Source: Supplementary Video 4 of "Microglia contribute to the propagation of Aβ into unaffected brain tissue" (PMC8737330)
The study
The authors ask whether microglia, the resident immune cells of the brain, play a part in how amyloid beta reaches unaffected brain tissue in mice. They use several ways of altering microglia, one of which is loss of the gene Irf8.

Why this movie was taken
It tests microglia lacking Irf8 in a focal injury assay; a companion movie shows an Irf8+/- mouse. This is an Irf8-/- mouse, 12-14 weeks old, anaesthetised, imaged by two-photon microscopy through a cranial window over the somatosensory cortex. Green is GFP in microglia (Cx3cr1-GFP, inferred from the mouse lines described). A small spot about 50 µm below the brain surface was injured with a focused laser. The asterisk is taken to mark the lesion, as in a figure of the paper. Single panel; the methods give one recording every 5 min for 35 min, which fits the 8 frames, but no clock is printed. Depth 30-70 µm. Scale bar 15 µm.

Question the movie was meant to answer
What do microglia lacking Irf8, near to and far from a laser lesion, do in the half hour or so after it?

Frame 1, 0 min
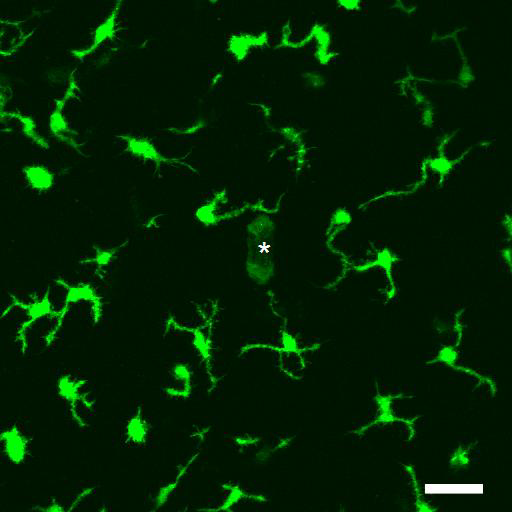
Microglia tile the cortex, each normally surveying its own patch with fine branches that constantly extend and retract. In normal brain, focal laser damage releases ATP. Its breakdown product ADP acts on P2Y12 receptors, and within minutes nearby cells steer their processes to the wound and wall it off while their bodies stay put; mice lacking P2Y12 respond less to laser damage (PMC4786684). Irf8 is a transcription factor that sets up microglial identity. In other work, cortical microglia lacking it are more numerous, with stunted processes and about a quarter of the normal surface area (PMC3498170), and P2ry12 is among their strongly reduced genes (PMC10461927). The test here is whether such cells still detect the injury and direct processes to it, and whether distant cells stay at rest.

At this first time point the microglia, reported by GFP, are numerous but poorly arborised: most have a few stout, short branches fringed with tiny spikes, and some are almost rounded, although branches leaving the imaged depth would be missed. The lesion shows as a faint, elongated glow, about 17 by 8 µm, probably autofluorescence of burnt tissue rather than a cell. No ring of processes encloses it. One neighbour has a branch running along its edge, and another, on the opposite side, has a thin process pointing at it. A single frame cannot say whether these are responding or were already there.

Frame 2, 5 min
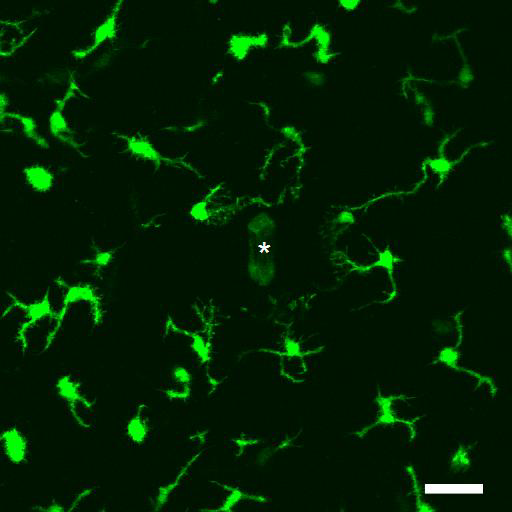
Microglia lacking Irf8 do detect the injury: within 5 min, cells around it are rebuilding their lesion-facing processes while their bodies stay within about 2 µm of where they were. The cell beyond one end of the lesion extends two processes toward it, one by about 5 µm. On one flank, a stout branch gives way to a haze of fine tips, and its neighbour's branch opens into a small basket facing the wound. The cell at the opposite end loses its single thin pointer, and scattered tips now lie between it and the lesion, probably a fan of branches crossing the imaged depth; those nearest the basket cell line up with that cell's lower branch and may be its tips instead. The neighbour touching the edge frays its branch into many filaments.

The reaction also reaches farther out. A cell whose body lies about 45 µm away lengthens a long process toward the lesion by about 4-5 µm, up to the body of the cell with the haze, and a second cell pushes its lesion-facing process forward by about 2 µm. Most other distant cells change only in small twigs, which argues for a cue spreading from the wound, probably ATP/ADP, over general surveillance. Enough purinergic sensing and actin remodelling probably survives, though neither is measured here. Heat damage could contribute to the fraying, but not easily to the directed growth. The wound is not yet enclosed.

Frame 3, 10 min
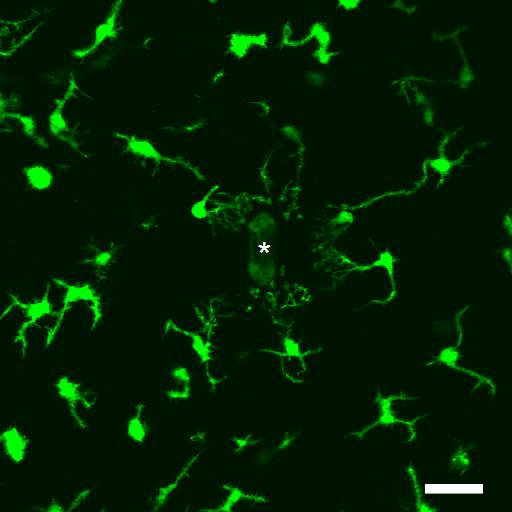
The neighbouring microglia are now converging on the wound from several sides, with their cell bodies still anchored. Beyond one end of the lesion, the scattered tips have become a looped, knobby network reaching almost to its edge. A thin stalk joins its middle to the cell behind, which supports the earlier guess of a fan for that part; the loops nearest the basket cell still end close to that cell's lower branch, so two cells may contribute. At the other end, both branches lengthen toward the damage while one thins near its base. On the flank, the basket opens into a spray whose tips advance about 4-5 µm, roughly 1 µm/min and just below the 1.2-1.6 µm/min reported for normal microglia (PMC6513965); the neighbouring haze gains only about 2 µm.

Branching at the front suggests actin-driven growth up a chemical gradient, probably ATP/ADP. The basket cell also loses short spikes facing elsewhere, perhaps redirecting membrane and cytoskeleton, though they may have left the imaged depth. The long process of the distant cell keeps its new length but gains little more, and the other distant cells mostly shuffle twigs, so vigorous growth is confined to the nearest cells. Gaps along both flanks leave the wound open.

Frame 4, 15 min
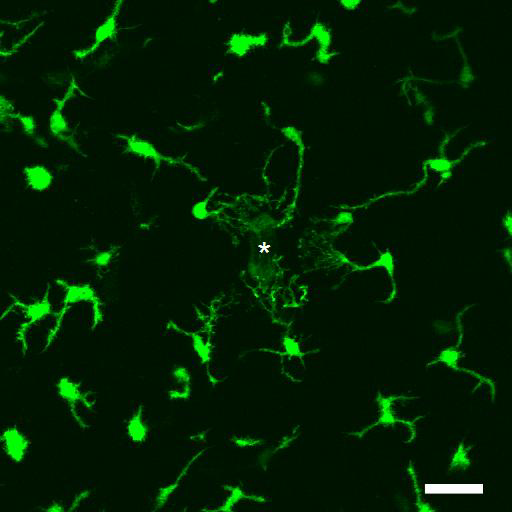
Microglial processes now reach the lesion at both ends, so Irf8-deficient cells progress from steering toward damage to contacting it. The cell that extended two branches has consolidated one: the beaded, fragmented process is now thick and continuous, curving onto the wound edge, as if cytoplasm and probably microtubules were filling a path explored by actin-rich tips. The other stays slender. At the opposite end, the looped network thickens and sends arms up both sides of the lesion, one advancing about 5 µm. The neighbour's filaments spread across the near end, where the damaged tissue's outline blurs, perhaps because processes cover it.

The flank spray advances about 3-4 µm but is still several micrometres short. The basket cell shortens a branch facing away, and the cell behind the looped network loses part of its rear loop; this favours redirection of cell material, though shifts in depth remain possible. Both flanks remain open, cell bodies hold position, and distant cells show little directed change.

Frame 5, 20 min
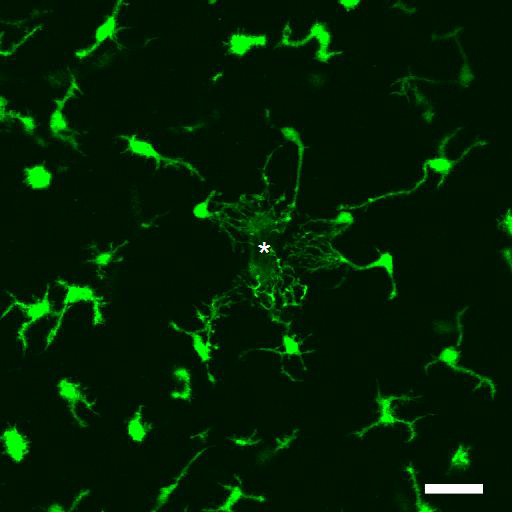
The wound is being closed from its sides as well as its ends, still by microglial processes rather than moving cells. The flank spray resolves from scattered tips into long, nearly parallel filaments and advances about another 3-4 µm, leaving a gap of a few micrometres. Its fanned, aligned growth fits many tips following one shared gradient, probably of ATP/ADP. On the opposite flank, the cell touching the wound sends a thin filament along the lesion, and a cell farther back pushes its fine branches several micrometres closer.

The looped network thickens against its end of the lesion, one arm climbing along the edge while the other draws inward. The branch I called consolidated at 15 min now thins by about a quarter, and its curved foot shrinks to a bright point that still sits on the wound edge. Its contact therefore seems to outlast its thickening; because the cell body dims too, part of the thinning may be a small change in imaged depth. The basket cell and the farther-back cell shorten rear branches, again favouring redirection of material. Distant cells only shuffle twigs.

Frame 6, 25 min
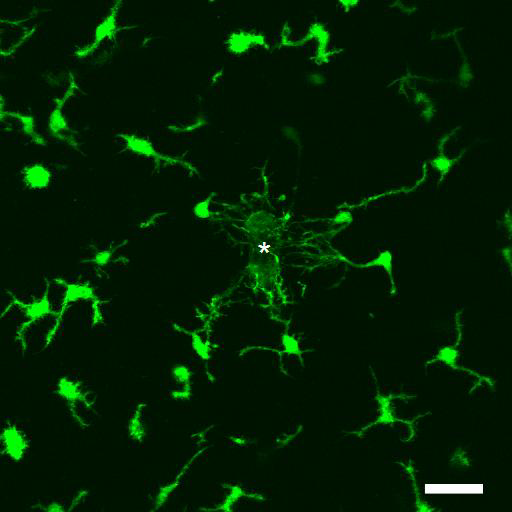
The microglial response shifts from exploring to consolidating, with processes now meeting the wound around roughly half of its outline. On the flank, the spray of many fine tips becomes fewer, thicker, straighter strands that advance only about 1-2 µm and now end at or just short of the damage. The looped network loses its outer loops, leaving one isolated remnant on the side of the basket cell, and becomes thick strands pressed against the lesion. The farther-back cell now reaches the edge with a slender process, but part of the flank between it and the cell touching the wound stays empty. Probably tips that touch damage are stabilised while unsuccessful ones are withdrawn, and advance slows where the gap runs out.

The cell that sent two branches nearly vanishes, body and main branch together, and several distant cells dim too, yet a bright point remains where its branch met the wound. That fits a small change in imaged depth better than retraction, so the thinning I noted at 20 min may have had the same cause. Some lost filaments could also reflect it. Visible cell bodies stay put, and the long process from the more distant cell holds its length beside its neighbour's body without advancing.

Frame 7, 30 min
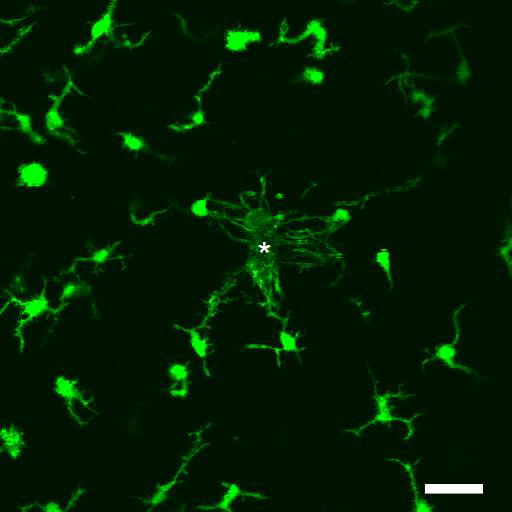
Microglial processes are now settling around the wound as a radial array, with little further advance. From the two cell bodies nearest the flanks, the processes run to the lesion as smoother, straighter, more continuous strands, and several from the spray now meet its edge. The looped network draws tighter, its spread arms merging into a dense mesh over that end of the damage. Probably tips that gained contact are held by adhesion and straightened by tension or filled with cytoskeleton, while side branches are withdrawn; none of this is measured here.

Elsewhere, whole cell bodies dim while others come into view, so the imaged depth has shifted again, supporting the explanation given at 25 min. The basket cell's missing stalk and the long distant process, now broken up and without its cell body, therefore need not be real retractions. The cell bodies that can still be followed near the lesion stay put, and distant cells show no convincing directed growth.

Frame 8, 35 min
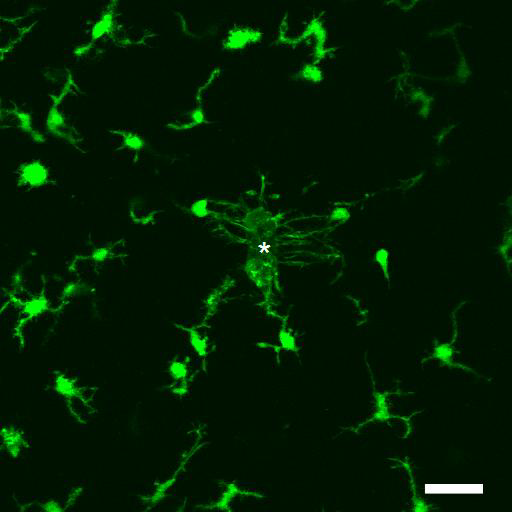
The response has reached a near-plateau: microglia lacking Irf8 hold and tighten the contacts they made, and these still cover only about half to two-thirds of the wound's outline. At the end once covered by the looped network, the processes draw in to a compact, rounded mesh capping the damage. On the spray's flank, the strands thin out in their outer parts but become denser next to the wound, as if material were moving inward, and on the opposite flank more strands now run from the cell touching the wound. The cell behind the mesh keeps its stalk, while a branch running sideways from it appears about 3 µm shorter; that branch has faded and returned before, so this may be depth rather than withdrawal.

Not every contact lasts. The farther-back cell's slender tip no longer reaches the lesion, and its process now ends in a bushy tip about 4 µm away. This could be real withdrawal as the ATP/ADP signal fades, or a tip leaving the imaged depth; either way, my 30 min idea of stabilised contact does not clearly hold for it.

Cell bodies stay put and distant cells only shuffle twigs. Irf8 is therefore not essential for local, directed responses to injury, although coverage remains uneven and comparing strength or speed needs the Irf8+/- movie.

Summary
In normal cortex, damaged tissue releases ATP, and its product ADP, acting on P2Y12, guides microglial processes to the wound. Here, microglia lacking Irf8 begin with few, stout branches and no ring around the lesion (0 min). By 5 min, neighbours redirect growth toward it, and a cell about 45 µm away lengthens a process by 4-5 µm. By 10 min stout branches have become sprays and networks of fine processes, the fastest advancing about 1 µm/min. Processes reach both ends by 15 min and close in from the flanks by 20 min, when contact covers about half of the outline. After that coverage rises little, and fine tips give way to fewer, straighter strands. By 35 min, strands run to the flanks and a compact mesh caps one end, although one farther-back process no longer makes contact. Cell bodies near the lesion stay put. The cells probably follow a local purinergic gradient by rebuilding actin, but neither was measured. In other work P2ry12 is strongly reduced in Irf8-null microglia (PMC10461927), so residual P2Y12 may suffice or another sensor may contribute. Late changes in imaged depth make some apparent losses uncertain.

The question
Near the lesion, Irf8-deficient microglia detect damage, direct processes to it and partly enclose it without moving their cell bodies (0, 10, 20 and 25 min); contacts largely persist at 35 min. Farther away, most cells only shuffle twigs. Two exceptions extend a process toward the lesion, one by 4-5 µm by 5 min and one by 2-3 µm by 10 min, and then stop.

The movie clearly answers the qualitative question for this animal. Whether the response is normal is answered only partly. In the companion Irf8+/- movie, finely branched cells form a dense front of bulb-tipped processes that keeps closing, with processes within 3 µm of nearly the whole outline by 35 min. The Irf8-/- cells make contact at least as early but level off at about half to two-thirds, with thin strands and an open stretch on one flank. Recognition and steering thus look preserved and enclosure less complete, perhaps simply because these cells have fewer branches. This is one animal of each kind, lesion size and initial distances differ, there is no pre-injury frame, and depth shifts limit the late frames.

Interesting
1. Stout branches open into sprays (0-10 min), which coarsen into straight strands (20-35 min). Exploration may precede stabilisation by adhesion, tension or microtubules. The sequence is fairly clear, the mechanism speculative. Test with actin and microtubule reporters, fast volumetric imaging and brief cytoskeletal inhibition.

2. Some responders shorten branches facing away: the cell behind the mesh loses most of its rear loop between 10 and 25 min, and the basket cell its rear branch by 20 min. Much of this precedes the main depth shift, so limited membrane or cytoskeleton may be redistributed. Confidence is moderate. Test by measuring whole-cell process volume in deep stacks.

3. The distant cell's long process stops beside a responding neighbour's body (5-25 min), and another cell's process gains only 2-3 µm. Nearer cells may block access or deplete ATP/ADP, or the cells may differ in sensitivity. Confidence is low. Test by ablating the nearer cell before injury, or with an extracellular ATP sensor and P2Y12 blockade.

